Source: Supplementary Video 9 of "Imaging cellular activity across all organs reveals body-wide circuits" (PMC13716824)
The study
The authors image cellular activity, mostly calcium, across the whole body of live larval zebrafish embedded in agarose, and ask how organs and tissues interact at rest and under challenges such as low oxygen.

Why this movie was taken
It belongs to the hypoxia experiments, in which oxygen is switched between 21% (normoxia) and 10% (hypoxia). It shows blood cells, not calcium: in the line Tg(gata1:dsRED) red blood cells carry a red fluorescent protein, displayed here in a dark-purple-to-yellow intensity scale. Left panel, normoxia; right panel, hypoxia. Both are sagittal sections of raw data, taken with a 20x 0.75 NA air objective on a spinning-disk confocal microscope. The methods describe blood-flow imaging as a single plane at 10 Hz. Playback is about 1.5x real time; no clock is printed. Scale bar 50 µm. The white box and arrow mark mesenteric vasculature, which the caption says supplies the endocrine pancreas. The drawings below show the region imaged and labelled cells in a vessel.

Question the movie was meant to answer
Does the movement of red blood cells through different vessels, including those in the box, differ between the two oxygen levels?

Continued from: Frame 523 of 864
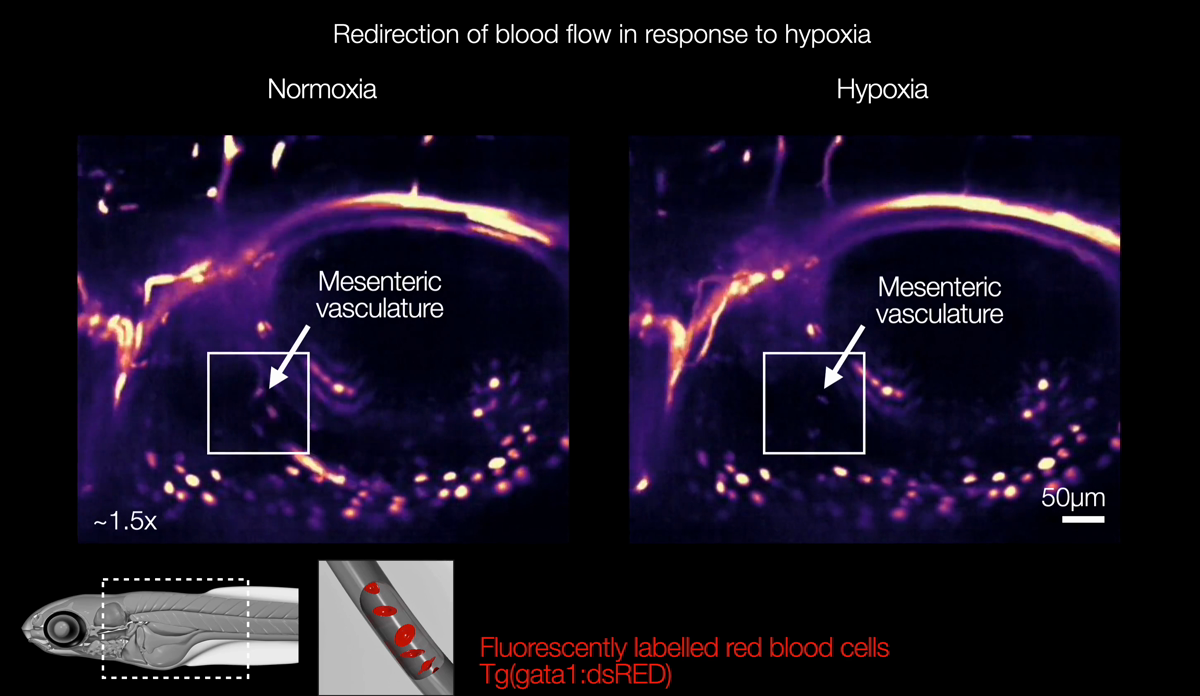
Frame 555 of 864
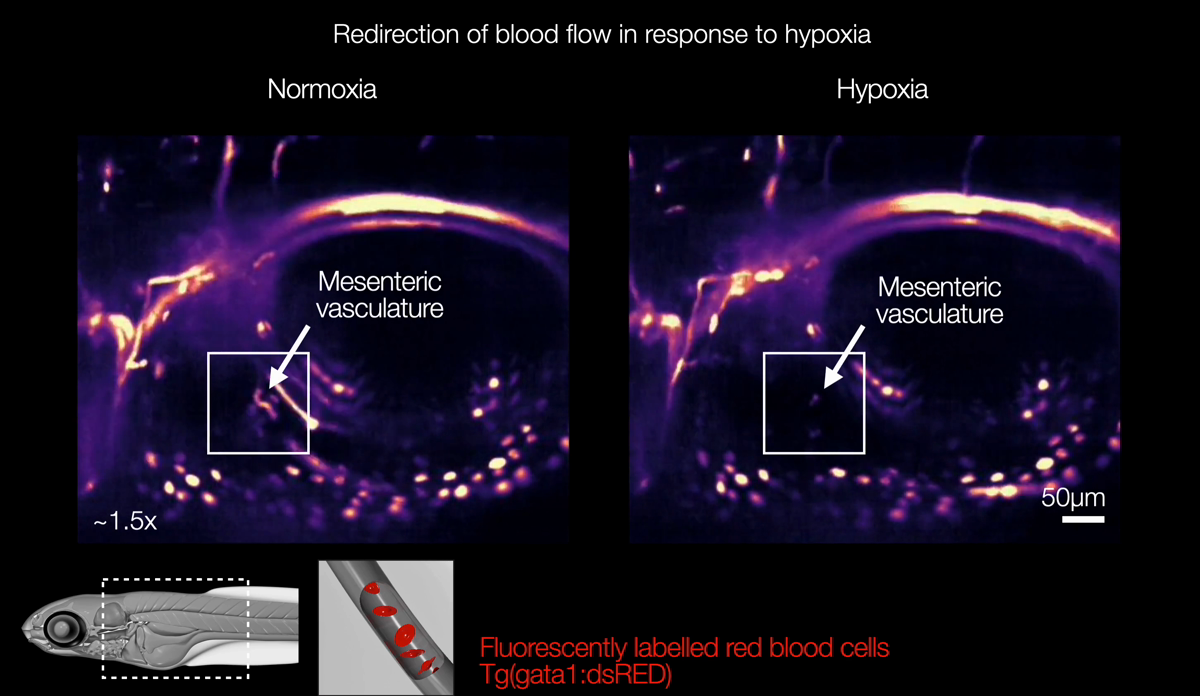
In normoxia, blood descends from the dorsal side into the mesenteric bed, as expected if the supplying artery branches from the aorta. Over about 0.8 s, probably two beats or so, the normoxic vessels first hold faint loops and separate cells. A streak then runs in through the dorsal edge of the box and ends in a bright curl, the tortuous vessel fills with coiled blood, and finally the straight vessel fills past the posterior edge. That order suggests one inflow pulse spreading through the local network, although the straight vessel could be a separate branch.

A faint trail also links the tortuous vessel to the ventral one, making it a likelier partner than the straight vessel.

In hypoxia, no such inflow appears and the box keeps only faint spots, while anterior vessels carry changing streaks and a posterior ventral stretch briefly brightens. Pumping therefore continues, and restriction at or above the mesenteric inflow, probably arteriolar constriction, fits best. Constriction itself is not visible here, because only cells are labelled, not vessel walls.

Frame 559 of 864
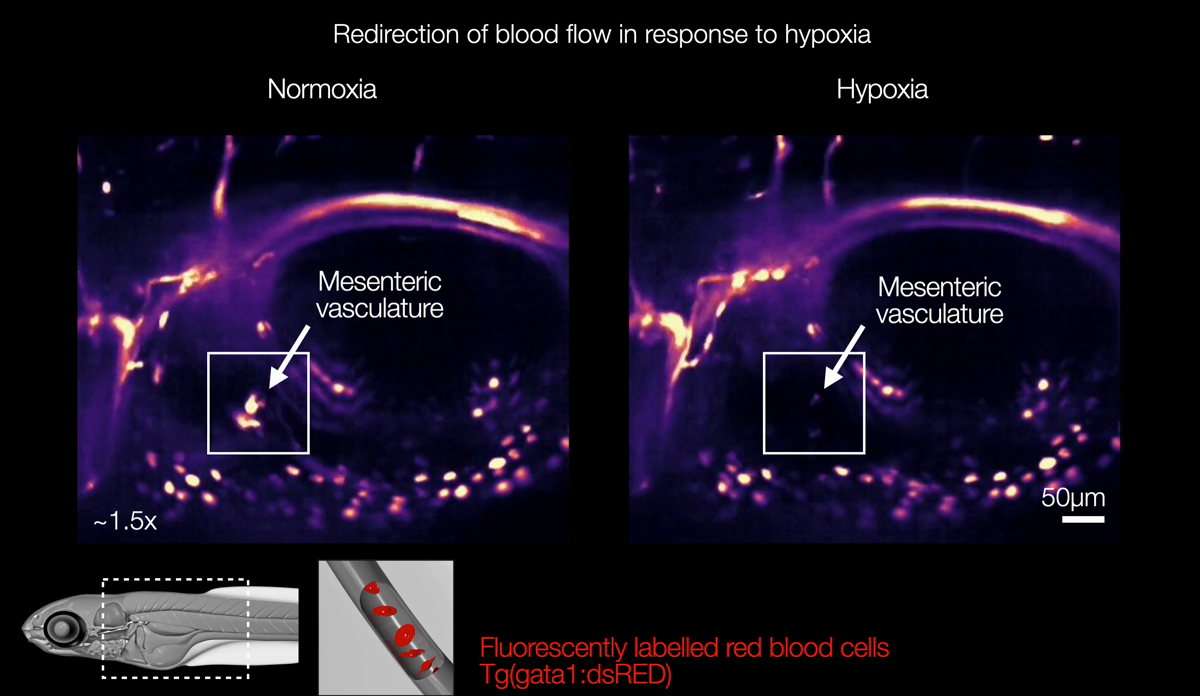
Within a single new exposure, about 0.1 s later and only a fraction of a heartbeat, the normoxic mesenteric bed shifts from fast transit to cells that are probably moving slowly. The long streak clears from the straight vessel, and two compact, bright signals, each probably one or a few red cells, now occupy the tortuous vessel, where only a thin coil was visible before. Slowing between pulses would explain this, but so would new cells arriving as others leave. Here the tortuous and straight vessels fill at different moments, which could happen whether they lie in series or are parallel branches.

In hypoxia no cell arrives, and two faint spots in the box hold their positions while axial and intersegmental signals change. The more ventral spot has been there from the start and is probably background. The other, at the dorsal bend of the loop, brightened gradually less than a second ago and has stayed put since, so it is more likely a halted red cell slightly out of focus. Neither shows persisting flow, so my early reading of such faint traces was too generous; the distinct cells seen earlier are the better evidence that these vessels stay open.

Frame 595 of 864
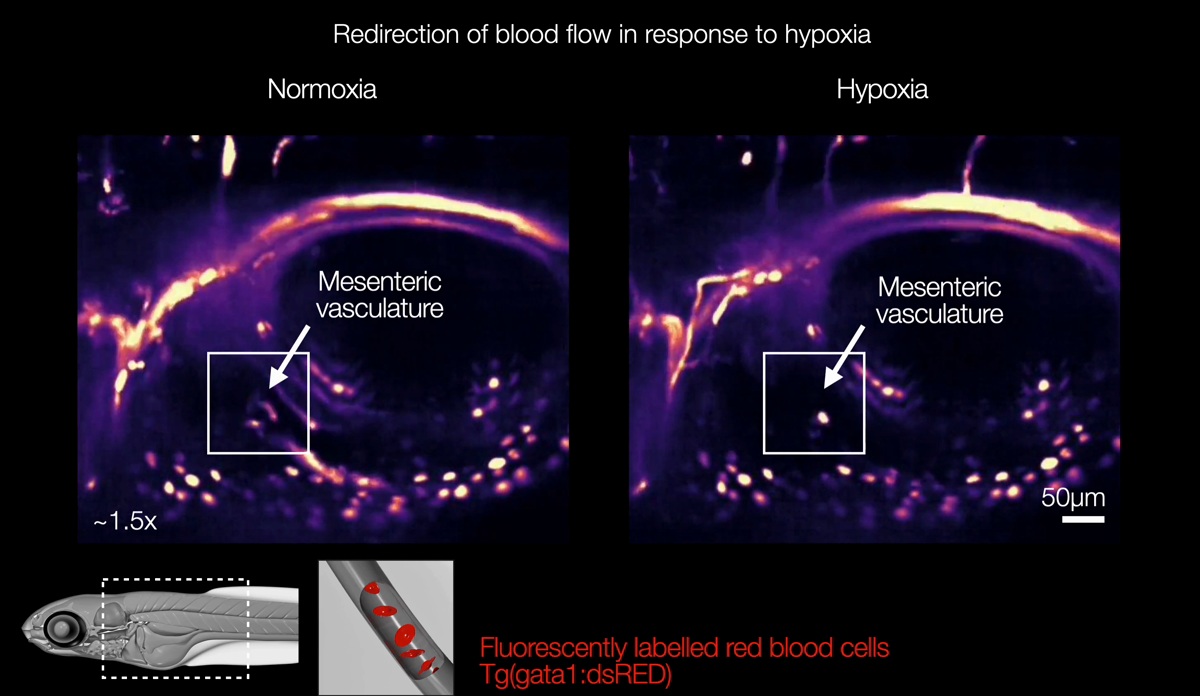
The larva's mesenteric vessels still conduct red cells at 10% oxygen, but rarely: over about 0.9 s, probably two or three beats, only a few single cells show in the hypoxic box. The faint spot at the loop's dorsal bend disappears, and in the same exposure a small dim cell appears about 24 µm away at the loop's next bend, then is gone. That is probably the halted cell moving on. A bright cell next appears at the posterior edge of the box, on the line of the straight vessel, and then a bright, compact cell in the loop. Both paths are therefore open, which argues against complete closure and fits reduced inflow.

In normoxia, the two bright signals remain in the tortuous vessel over the first 0.15 s or so, shifting and stretching only slightly, which supports slowing between pulses. They then clear, and a weaker delivery follows: small cells return to the loop while the straight vessel fills past the box. The straight vessel then dims as the ventral vessel brightens strongly. Normoxic supply therefore also varies from beat to beat.

The hypoxic ventral vessel brightens briefly while the loop is nearly empty, and intersegmental vessels carry streaks to or from the axial vessels. Flow thus continues elsewhere, supporting selective restriction over pump failure.

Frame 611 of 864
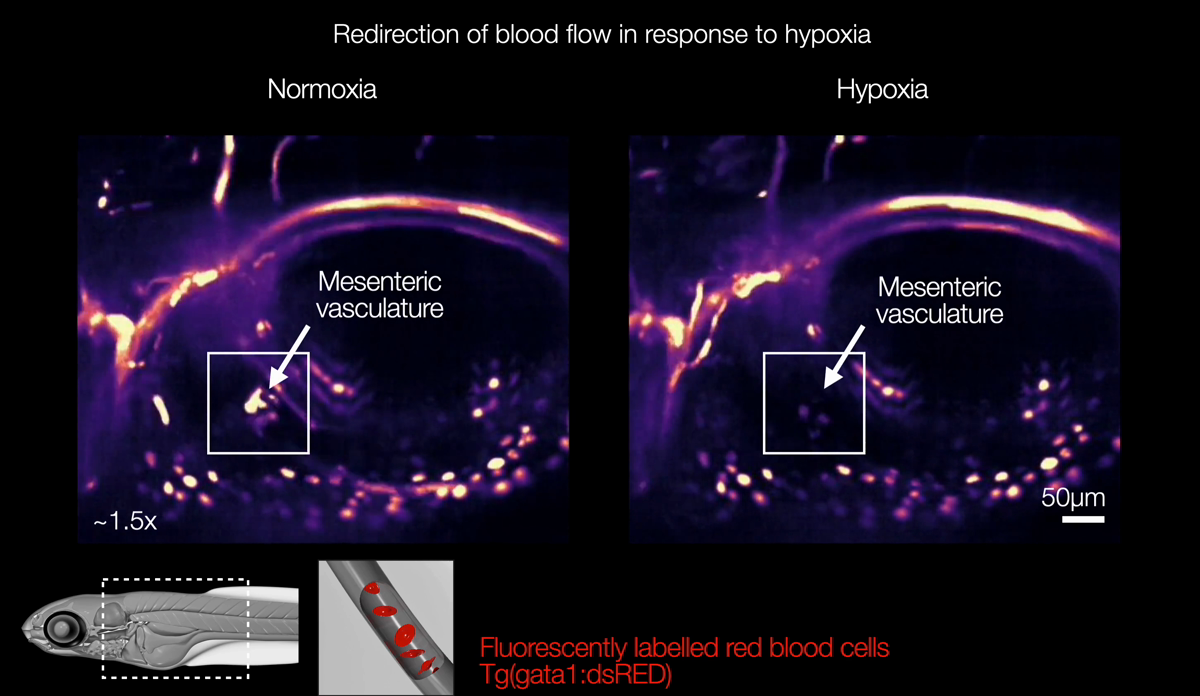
The normoxic larva sends a full pulse through its mesenteric bed, and this one shows best how the vessels connect. Over about 0.4 s, roughly one beat, the tortuous vessel goes from a faint coil to a bright curved streak, with a thin trail leaving its ventral end toward the box's posterior corner. The coil then brightens while the trail's end and the ventral vessel fill, and finally the cells compact in the loop. That order supports blood draining from the tortuous vessel into the ventral one, and the compaction fits slowing after the surge.

In hypoxia the single cell is gone by the next exposure, so it was not lodged, and no bright cell replaces it. Only dim signals come and go, some of which may be out-of-focus cells.

Hypoxic anterior vessels alternate between separate cells and long streaks, so the heart still pumps while mesenteric delivery lags, as upstream constriction would predict.

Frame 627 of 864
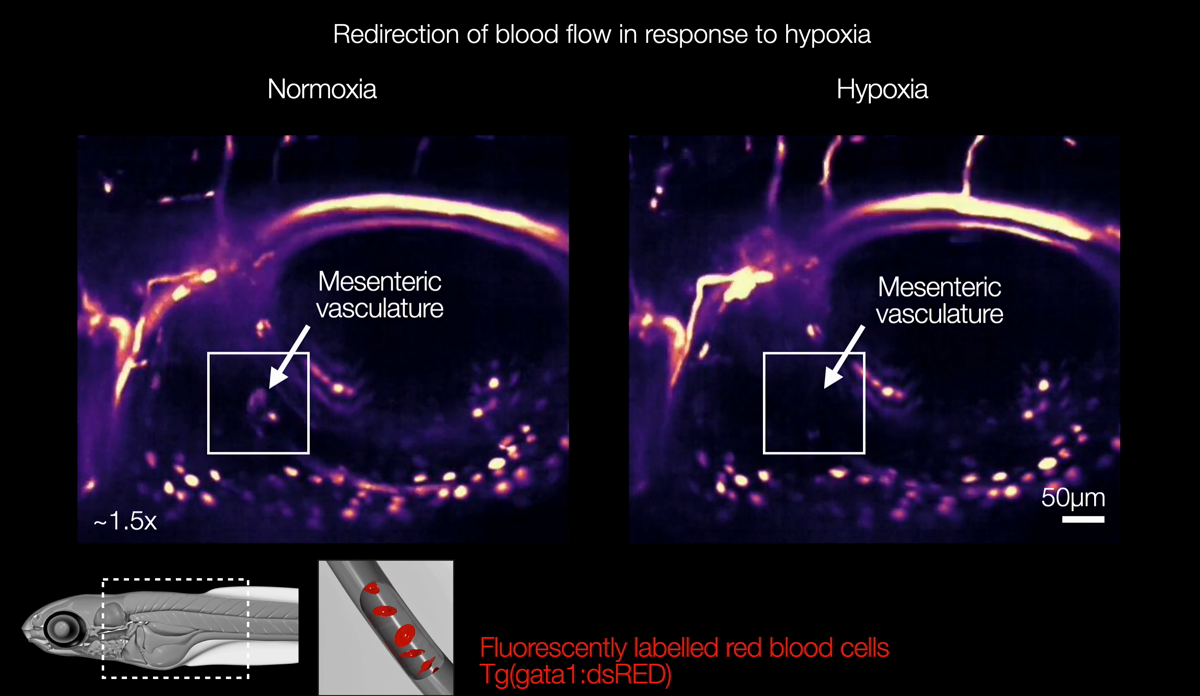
The larva's mesenteric vessels receive a pulse of red cells and then run nearly empty in normoxia, while in hypoxia they pass a single cell. Over about 0.4 s, roughly one beat, normoxic blood stretches into a coiled streak as the ventral vessel fills. It then compacts into bright cells in the loop, and finally leaves only a small cell and a faint coil. The repeated pairing supports a connection between tortuous and ventral vessels, but they fill together here, so drainage direction remains an inference.

In hypoxia one bright cell appears for a single exposure and is gone in the next, so the path is open and not plugged. The dim signals then fade until the box is almost dark, favouring transient or out-of-focus cells over fixed background.

Meanwhile, hypoxic blood streaks continuously through the anterior vessels and an intersegmental vessel joined to the axial band. The trunk muscle therefore still receives or returns blood, fitting selective visceral restriction; this one beat, with normoxia also emptying, cannot demonstrate diversion.

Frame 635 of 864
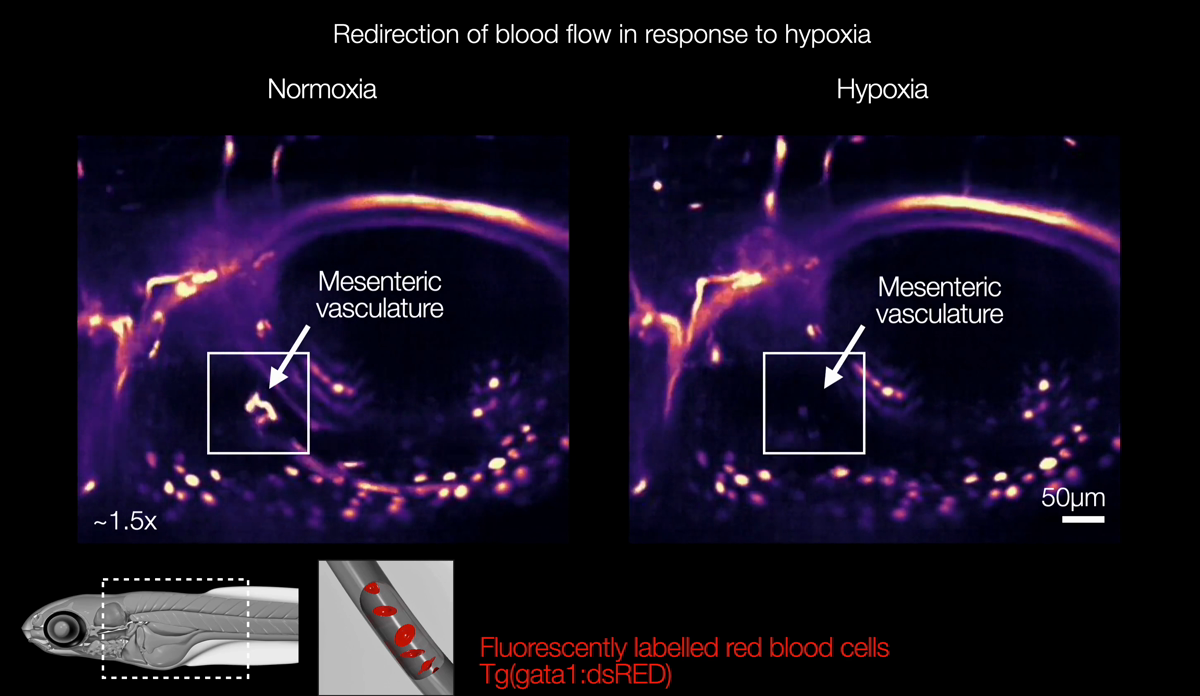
The normoxic larva refills its mesenteric bed within about 0.2 s, less than a heartbeat at typical larval rates, with blood taking the straight vessel first. The straight vessel streaks past the box's posterior edge while the tortuous vessel holds only a faint coil. It then dims as a bright, bent streak, probably one or a few cells in motion, fills the tortuous vessel. This staggered timing suggests parallel branches receiving cells at different moments, though out-of-plane links are possible. The ventral vessel already fills before the bright streak arrives, so my inference that it drains mainly the tortuous vessel is less secure.

In hypoxia, bright cells reach a point just dorsal to the box, beside the fixed spot, with a dim cell inside; in the next exposure the bright cells are gone and the box holds only faint traces. They may have taken a neighbouring branch or left the plane. Anterior vessels fill and then dim, so pumping continues, and reduced mesenteric inflow remains the likelier explanation.

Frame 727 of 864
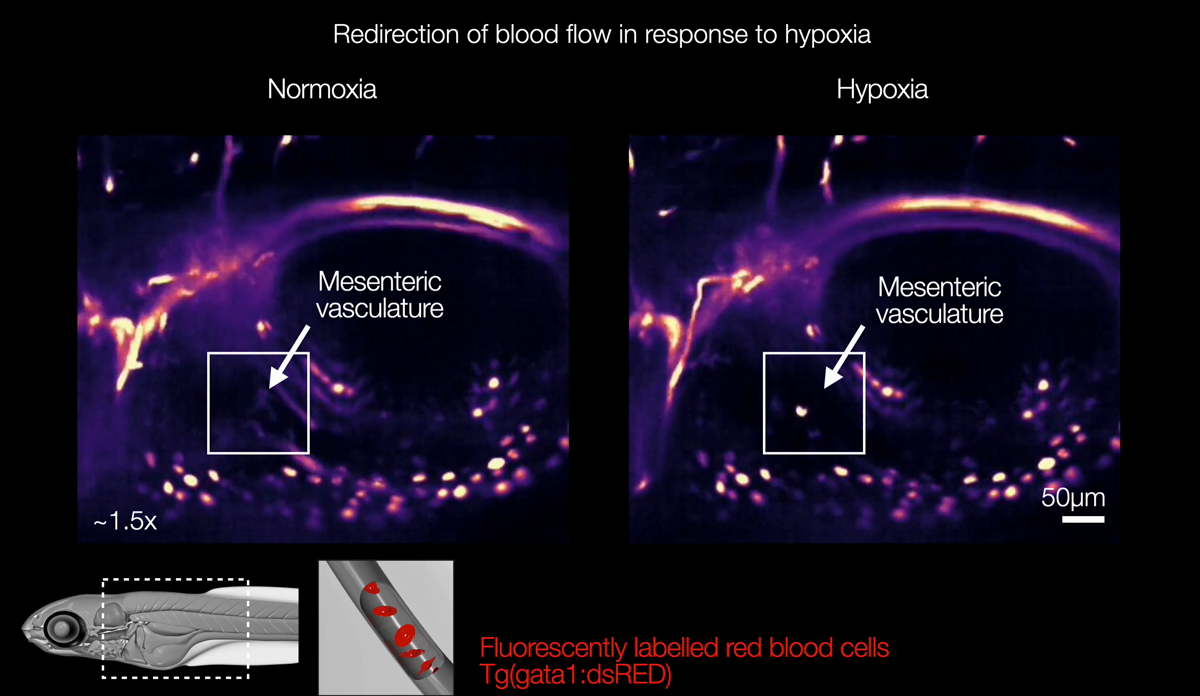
Red cells now stop inside the larva's hypoxic mesenteric vessels, whereas normoxic cells are replaced or moved on in every exposure, over roughly 2.3 s, probably several heartbeats. In hypoxia a streak crosses the straight vessel while another cell enters at the dorsal edge of the box. A compact cell then sits at the loop's dorsal bend for about 0.3 s, after which a cell appears about 25 µm farther on within one exposure, and a small cluster follows. The box next stays nearly empty for about 0.7 s. An elongated cell then appears at almost the same bend, stays motionless for about 0.8 s, and finally gives way to a compact cell about 21 µm on, probably the same one having moved.

The hypoxic box often holds a cell, but mainly because cells stay, not because many arrive. Halting at one bend and then moving suddenly fits weak, intermittent driving pressure, as upstream constriction could cause; a narrow or sticky segment could look alike. Intersegmental and anterior blood keeps moving meanwhile.

In normoxia the bent streak breaks up and repeated pulses follow. In one, a streak enters dorsally and runs down the straight vessel while the loop carries a curl; a brief lull ends the interval. The ventral vessel also fills less often in hypoxia here. Isolated cells pass between the anterior vessels and the box in normoxia too, so that route is no sign of diversion.

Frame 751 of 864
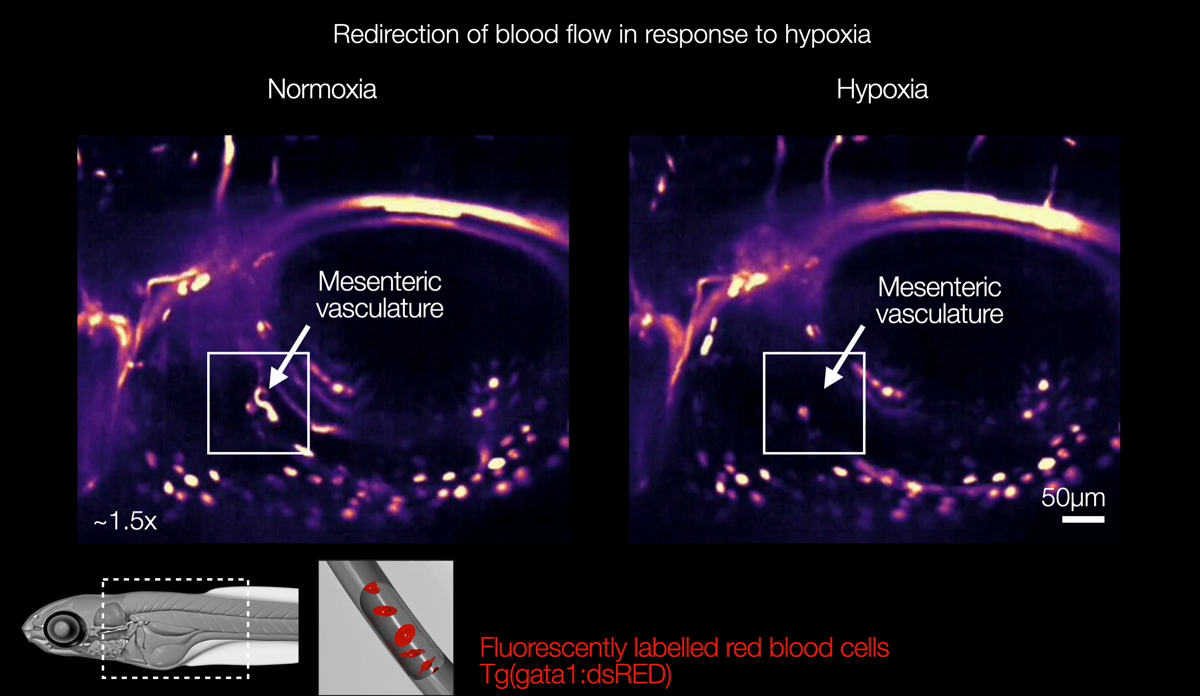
The larva's mesenteric bed recovers from its lull in normoxia, while in hypoxia it gains no clear new arrival over about 0.6 s, probably one or two beats. In normoxia, cells appear at the dorsal edge of the box and in the tortuous vessel, and compact cells linger in the loop as the straight vessel fills faintly. A short arc then lights the loop's dorsal bend, and a long curved streak follows while bright cells reach the straight vessel and the box's ventral corner. That fits slow filling followed by a surge of inflow.

In hypoxia, the bright compact cell shifts by only about 6 µm, then shrinks to a dimmer spot that holds one position for the rest of the interval. That place was dark until the cell reached it, so the spot is probably the same cell, halted and partly out of focus, and not fixed background. This is the second bend of the loop at which a cell has stopped. Such a stall would fit weak driving pressure, as upstream constriction could cause, though a cell caught on the wall could look alike.

Hypoxic blood meanwhile keeps moving in anterior vessels and finally brightens the ventral vessel, so the arrest is local.

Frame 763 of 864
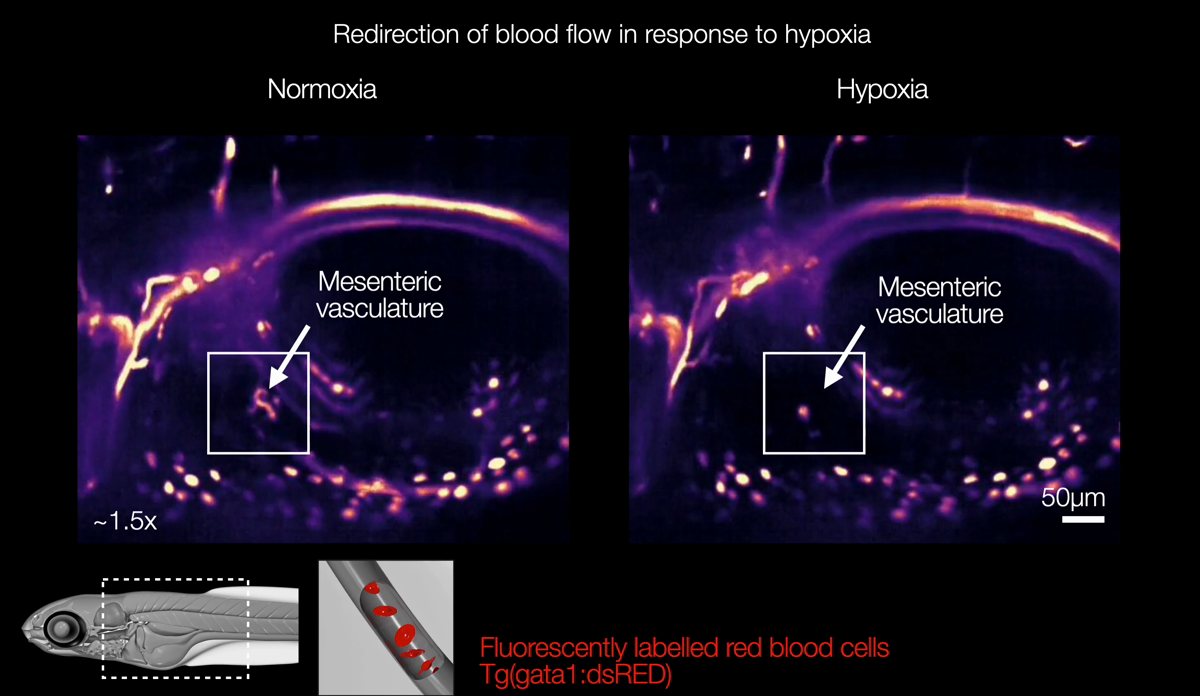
The normoxic larva hands its mesenteric supply from one vessel to another within about 0.3 s, roughly one heartbeat at typical larval rates. The long streak in the tortuous vessel breaks into small cells and then a faint coil, while the straight vessel carries a streak. The straight vessel then dims as cells return to the coil. Signal at the box's ventral corner clears just as the ventral vessel fills broadly, so that corner may feed it, although an earlier bright segment farther along leaves flow direction uncertain.

In hypoxia no new cell enters the box, and the same dim cell has now held its place for about 0.7 s, even as anterior vessels change from separate cells to streaks and an intersegmental streak shortens. At typical larval heart rates that spans about two beats, so ordinary slowing between beats cannot account for it. A stall from weak local driving pressure would fit, but the movie does not show whether the vessel upstream has narrowed or the cell is held by the wall.

